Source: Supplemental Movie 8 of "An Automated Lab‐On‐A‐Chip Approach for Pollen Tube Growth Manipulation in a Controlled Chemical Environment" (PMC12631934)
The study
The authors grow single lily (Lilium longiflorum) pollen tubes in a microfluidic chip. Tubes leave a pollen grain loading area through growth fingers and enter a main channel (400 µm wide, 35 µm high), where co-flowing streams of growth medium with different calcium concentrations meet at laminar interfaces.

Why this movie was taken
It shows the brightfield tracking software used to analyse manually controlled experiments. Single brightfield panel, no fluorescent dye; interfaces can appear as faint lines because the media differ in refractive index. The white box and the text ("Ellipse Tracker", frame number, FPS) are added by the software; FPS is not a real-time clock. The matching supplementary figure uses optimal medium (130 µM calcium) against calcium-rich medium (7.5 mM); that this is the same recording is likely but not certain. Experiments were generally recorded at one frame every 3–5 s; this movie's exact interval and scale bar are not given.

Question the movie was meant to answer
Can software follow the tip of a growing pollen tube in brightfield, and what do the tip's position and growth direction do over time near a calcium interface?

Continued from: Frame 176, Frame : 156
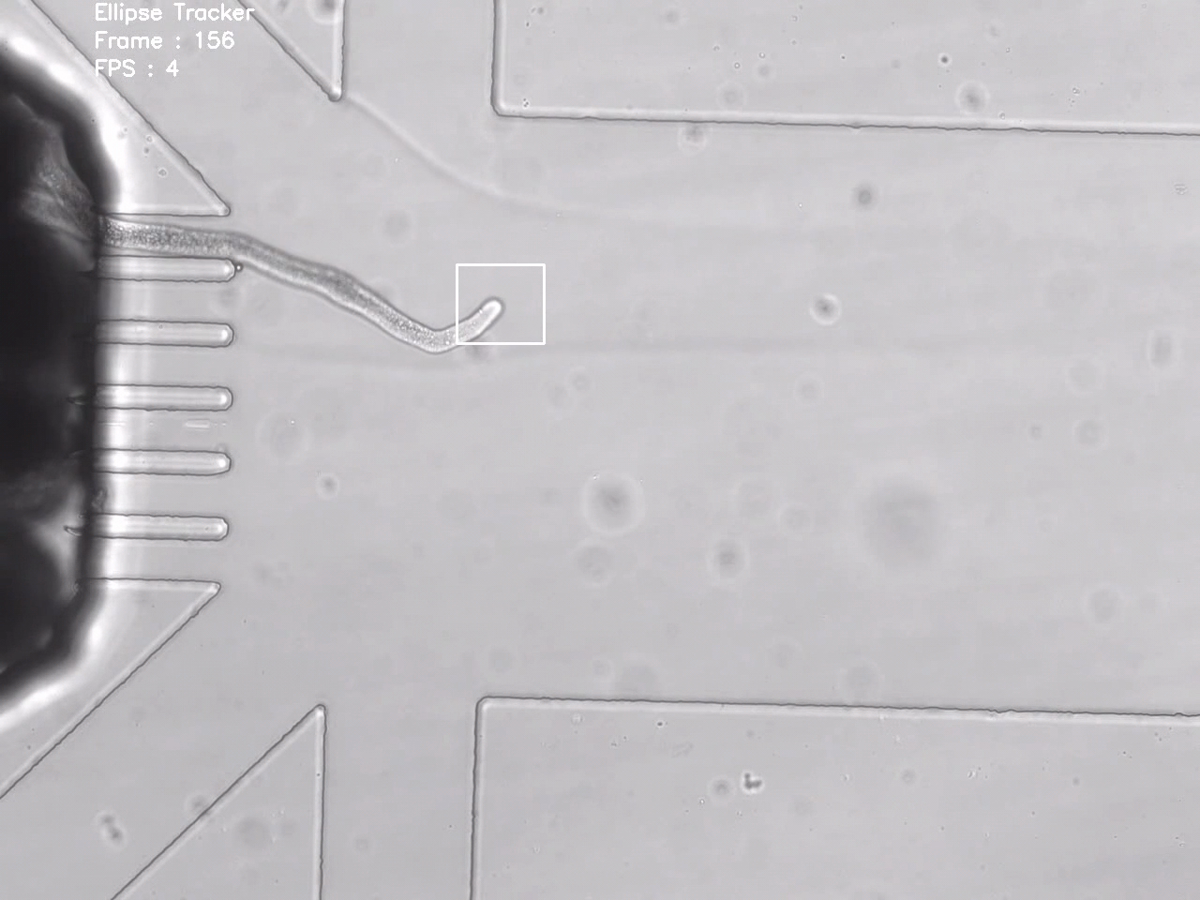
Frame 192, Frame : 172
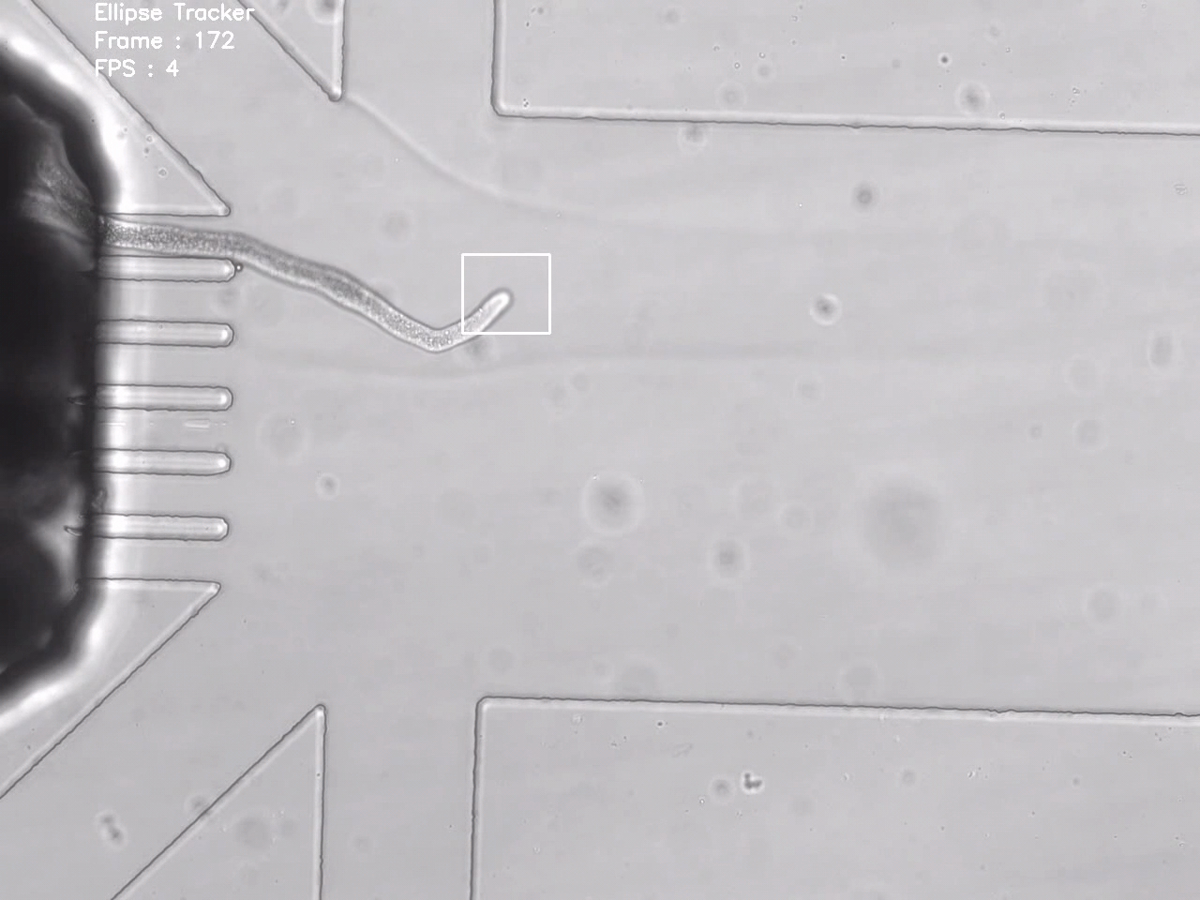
The pollen tube keeps elongating away from the presumed interface, and at a brisker pace again. Its apex gains about 8–9 µm in 16 frames, roughly 0.54 µm per frame against 0.45–0.5 in the preceding intervals. The advance holds at about 45° to the channel axis. The hook stays nearly fixed while the segment beyond lengthens almost straight, so secretion and wall yielding are probably centred on the new pole.

The interface meanwhile recedes about 4–5 µm, leaving the apex a little over 40 µm from it, more than two tube widths. The cell therefore keeps its direction without the boundary touching the growing wall, which fits a self-sustaining polarity of actin, calcium entry and exocytosis better than continued contact guidance. A shallow diffused gradient cannot be excluded. The recovery of rate away from the interface matches what followed the first contact, although a tip levelling out after tilting would look the same. The rounded dome and even width show no swelling, so turgor and wall delivery still appear balanced.

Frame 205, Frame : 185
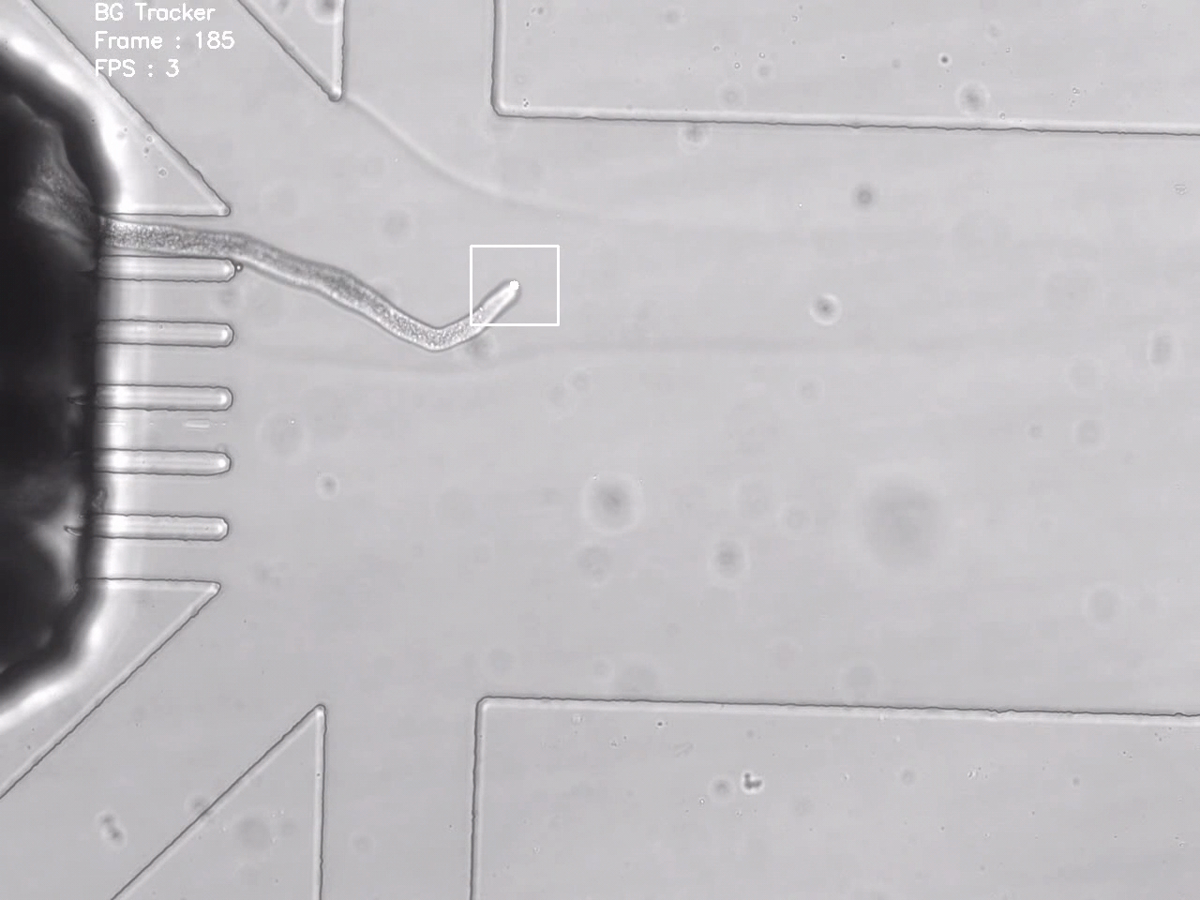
The pollen tube keeps extending away from the presumed interface on the heading it already had. Its apex gains about 7 µm in 13 frames, roughly 0.55 µm per frame, at about 45° to the channel axis, so secretion and wall yielding appear centred on the pole.

Granular cytoplasm fills the hook and the base of the newer segment, while the end stays paler. The organelle-rich cytoplasm has therefore followed the apex around the bend, and polarity inside the tube probably matches its new axis, although a brightfield view cannot show the actin or calcium gradient directly.

The interface drifts about 3–6 µm back toward the tube, but growth roughly offsets this, leaving the apex some 44 µm clear. Steady direction without contact still favours self-sustaining polarity, and the even width gives no sign of swelling.

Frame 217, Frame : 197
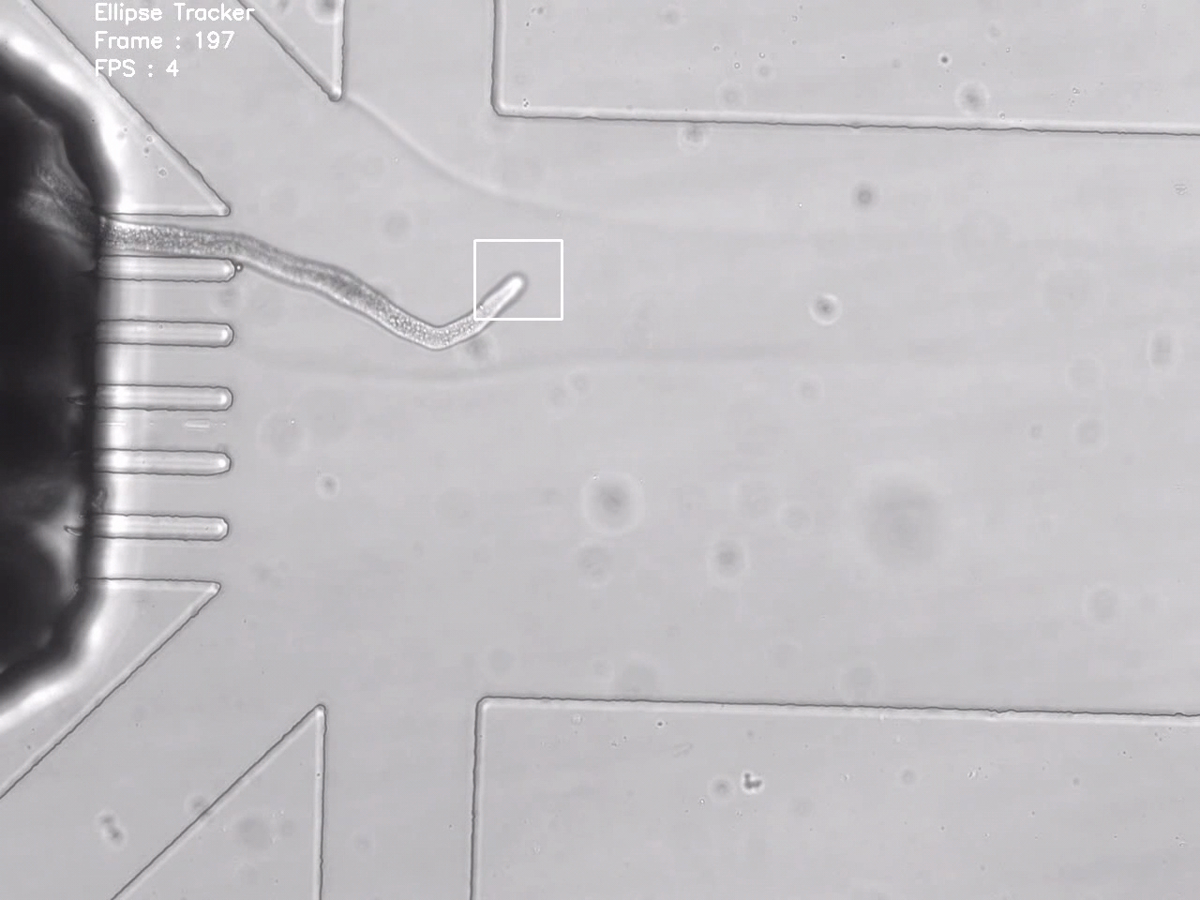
The pollen tube keeps elongating on its established heading, away from the presumed interface, with no new turn. Its apex gains about 7 µm in 12 frames, close to 0.6 µm per frame and still at about 45° to the channel axis. The segment beyond the hook lengthens almost straight, so secretion and wall yielding probably remain centred on the pole. The hook itself has crept about 2 µm away from the interface since frame 156, with less movement nearer the fingers while the channel walls stay still. The free part of the tube is therefore pivoting slightly, probably by elastic bending under flow, since this old wall no longer grows.

The granular cytoplasm still fills the hook, but the pale, smooth end beyond it spans roughly 30–40 µm. The vesicle-rich clear zone of pollen tubes is usually only 5–10 µm long (PMC4844360), so part of the paleness is probably optical: the dome's outline is blurred, and this segment probably lies at a different focal height. The whole pale end should not be read as vesicle-rich cytoplasm.

The interface recedes about 5–9 µm, leaving the apex some 55–60 µm clear. Sustained growth as the gap widens again favours self-sustaining polarity over contact guidance, although a shallow calcium gradient remains possible.

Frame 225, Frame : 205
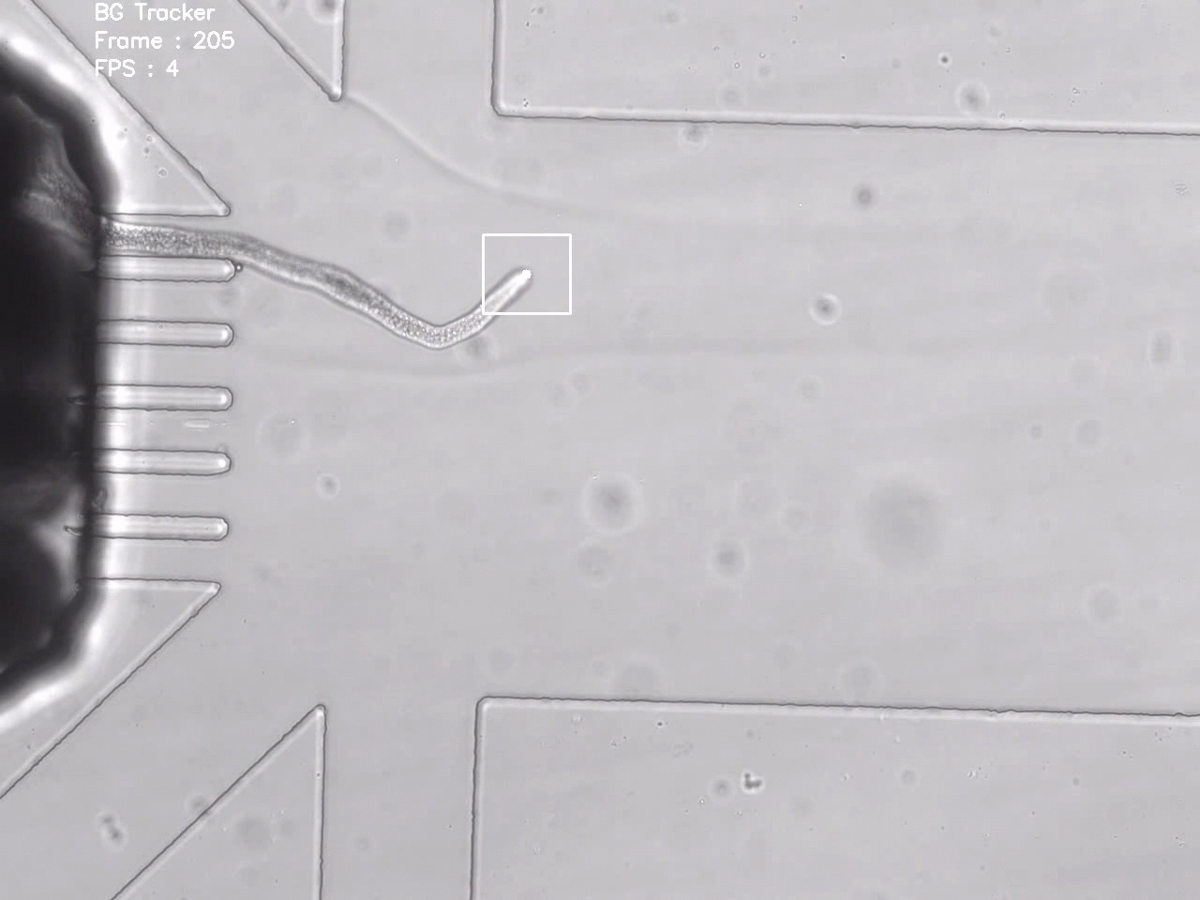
The pollen tube keeps elongating on its established heading at an unchanged pace: the apex gains about 4–5 µm in eight frames, again roughly 0.6 µm per frame, at about 45° to the channel axis. The newer segment lengthens nearly straight with an even width and rounded dome. Secretion and wall yielding therefore probably remain centred on the pole, with turgor and wall delivery in balance.

The interface behind the tube drifts about 4–6 µm toward it, which growth roughly offsets, so the gap stays between 55 and 60 µm. I have said little about the other faint line, which runs from the inlet corner on the far side and bounds the opposite side stream, also 7.5 mM calcium according to the opening card. The tip is now nearer to that line, about 43 µm away, and is heading toward it. Meeting it could test whether the cell turns back at a calcium boundary on its other flank. So far, the straight path shows no response to it.

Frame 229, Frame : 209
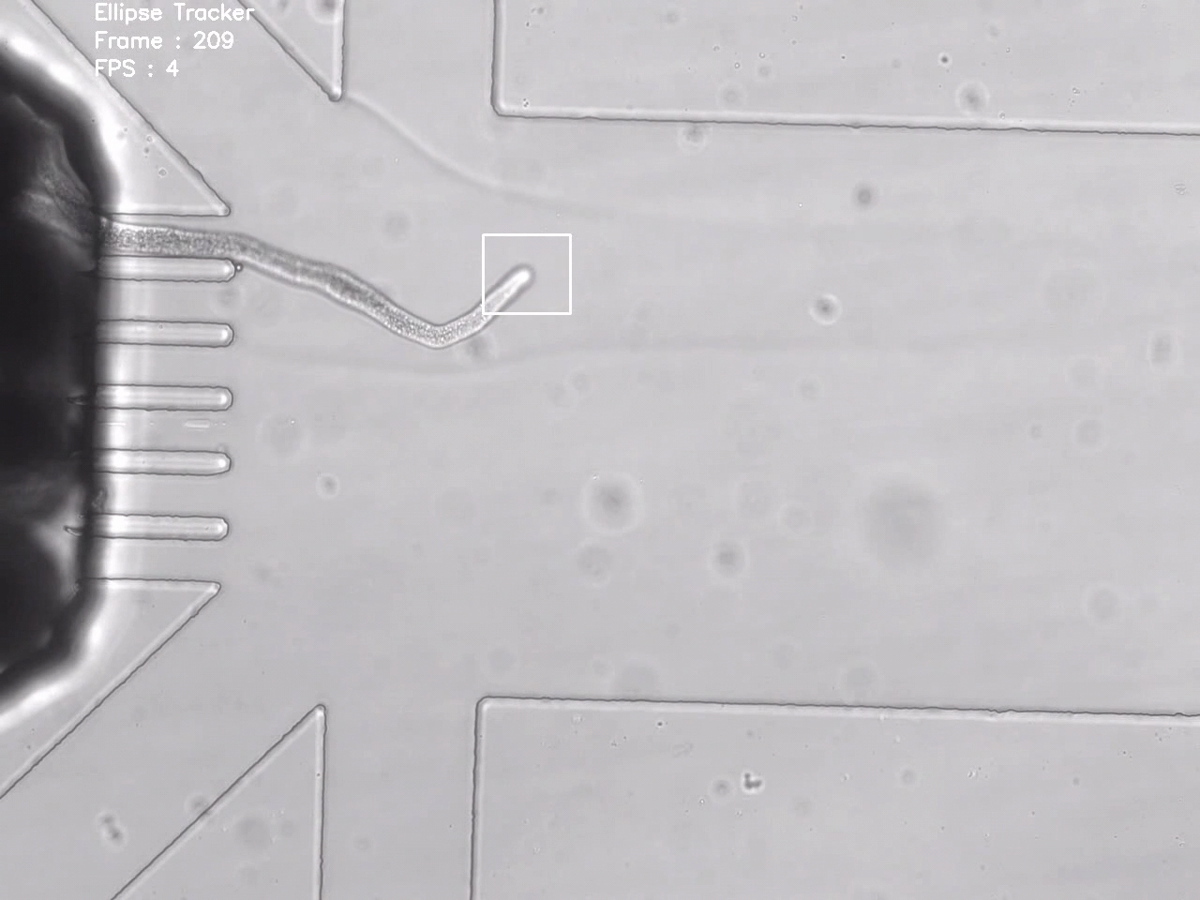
The pollen tube shows no clear change over these four frames: its apex shifts by at most about 2 µm, near the measurement limit but compatible with the earlier 0.5–0.6 µm per frame. This interval alone cannot reveal a pause or surge. The heading and even width are unchanged, so secretion and wall yielding probably remain centred on the pole. The dome is smooth and round again once the software's bright mark disappears.

Fine granules in the older shank rearrange from frame to frame while its outline hardly moves, which fits continued organelle streaming inside a wall that no longer elongates, although individual granules cannot be followed.

The interface behind the tube barely moves and stays a little under 60 µm from the apex, and the boundary of the opposite side stream is still just over 40 µm ahead. The cell has therefore met no new boundary, and its straight course does not yet test a second response.

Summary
The pollen tube is one tip-growing cell: secretion delivers soft pectin wall to the apex, turgor stretches it, and the older wall keeps its shape. A particle caught on the tip at about frame 116 stayed in place while the dome grew past it. The tube added about 110 µm over frames 1–209 (about 0.2 µm/s if frames are 3 s apart, as the 30-fold speed-up implies at an assumed 10 frames per second). It grew obliquely at a steady 0.58 µm per frame until the probable edge of the calcium-rich stream reached its dome at about frame 45. Growth then slowed to about 0.45 µm per frame (43–72), and from about frame 54 the tip turned. By frame 78 it pointed about 20° away, growth recovered to 0.56, and it held about 25°. A brief contact at frames 108–110 was followed by a second turn, to 37–39° by frame 121 and about 45° by 132, and by growth at about 0.49 until 156. The tube then held about 45° at 0.57 to the end, without swelling or rupture. This probably reflects shifts of secretion and wall yielding toward the far flank.

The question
The movie answers the tracking part clearly, at least for this tube: the box contains the tip in every frame. Its centre usually lies 3–4 µm, and never more than about 9 µm, from the apex measured independently. The box moves mainly every fifth frame, so it locates the tip well but is too coarse for frame-to-frame growth rate.

It answers the calcium part in good measure. The opening card gives 130 µM calcium in the middle streams and 7.5 mM in the side streams. The two faint lines have mirror-image contrast, so the tube probably grew in the optimal stream with calcium-rich medium beyond each line. Both contacts were followed, within about ten frames, by a turn away and slower growth. The longer, deeper contact (half the dome, tens of frames) gave a turn of nearly 50°; the brief one gave about 20°. In another movie of the study, with 20 mM side streams, a tube also turns away at such a boundary. There is one tube here and no uniform-calcium control, so calcium as the cause is well supported but unproven.

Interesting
1. Slowing accompanied both turns (frames 43–72 and 111–156). Calcium may both stiffen the near wall and reorganise secretion. Confidence is good for the first slowing, when the tip was in focus, and low for the second, because the tip blurs and tilting would shorten its apparent advance. Test: time controlled calcium pulses of different length and depth while tracking the tip in three dimensions.

2. The interface bows around the hook in frames 185–209, but is nearly straight in frame 49. The tube probably partly obstructs the shallow channel, so it reshapes the calcium field its own wall meets. Late on, the hook also creeps about 3 µm away from the interface, perhaps bent by flow. Confidence is moderate. Test: add a tracer dye and compare with flow simulations around a tube-shaped obstacle.

3. The tube kept its heading while the interface lay more than 20 and then nearly 60 µm away (frames 146–209). Polarity may outlast its cue, or a shallow gradient may persist. Confidence in the heading is high, in the cause low. Test: remove the interface after a turn while imaging calcium and actin reporters.

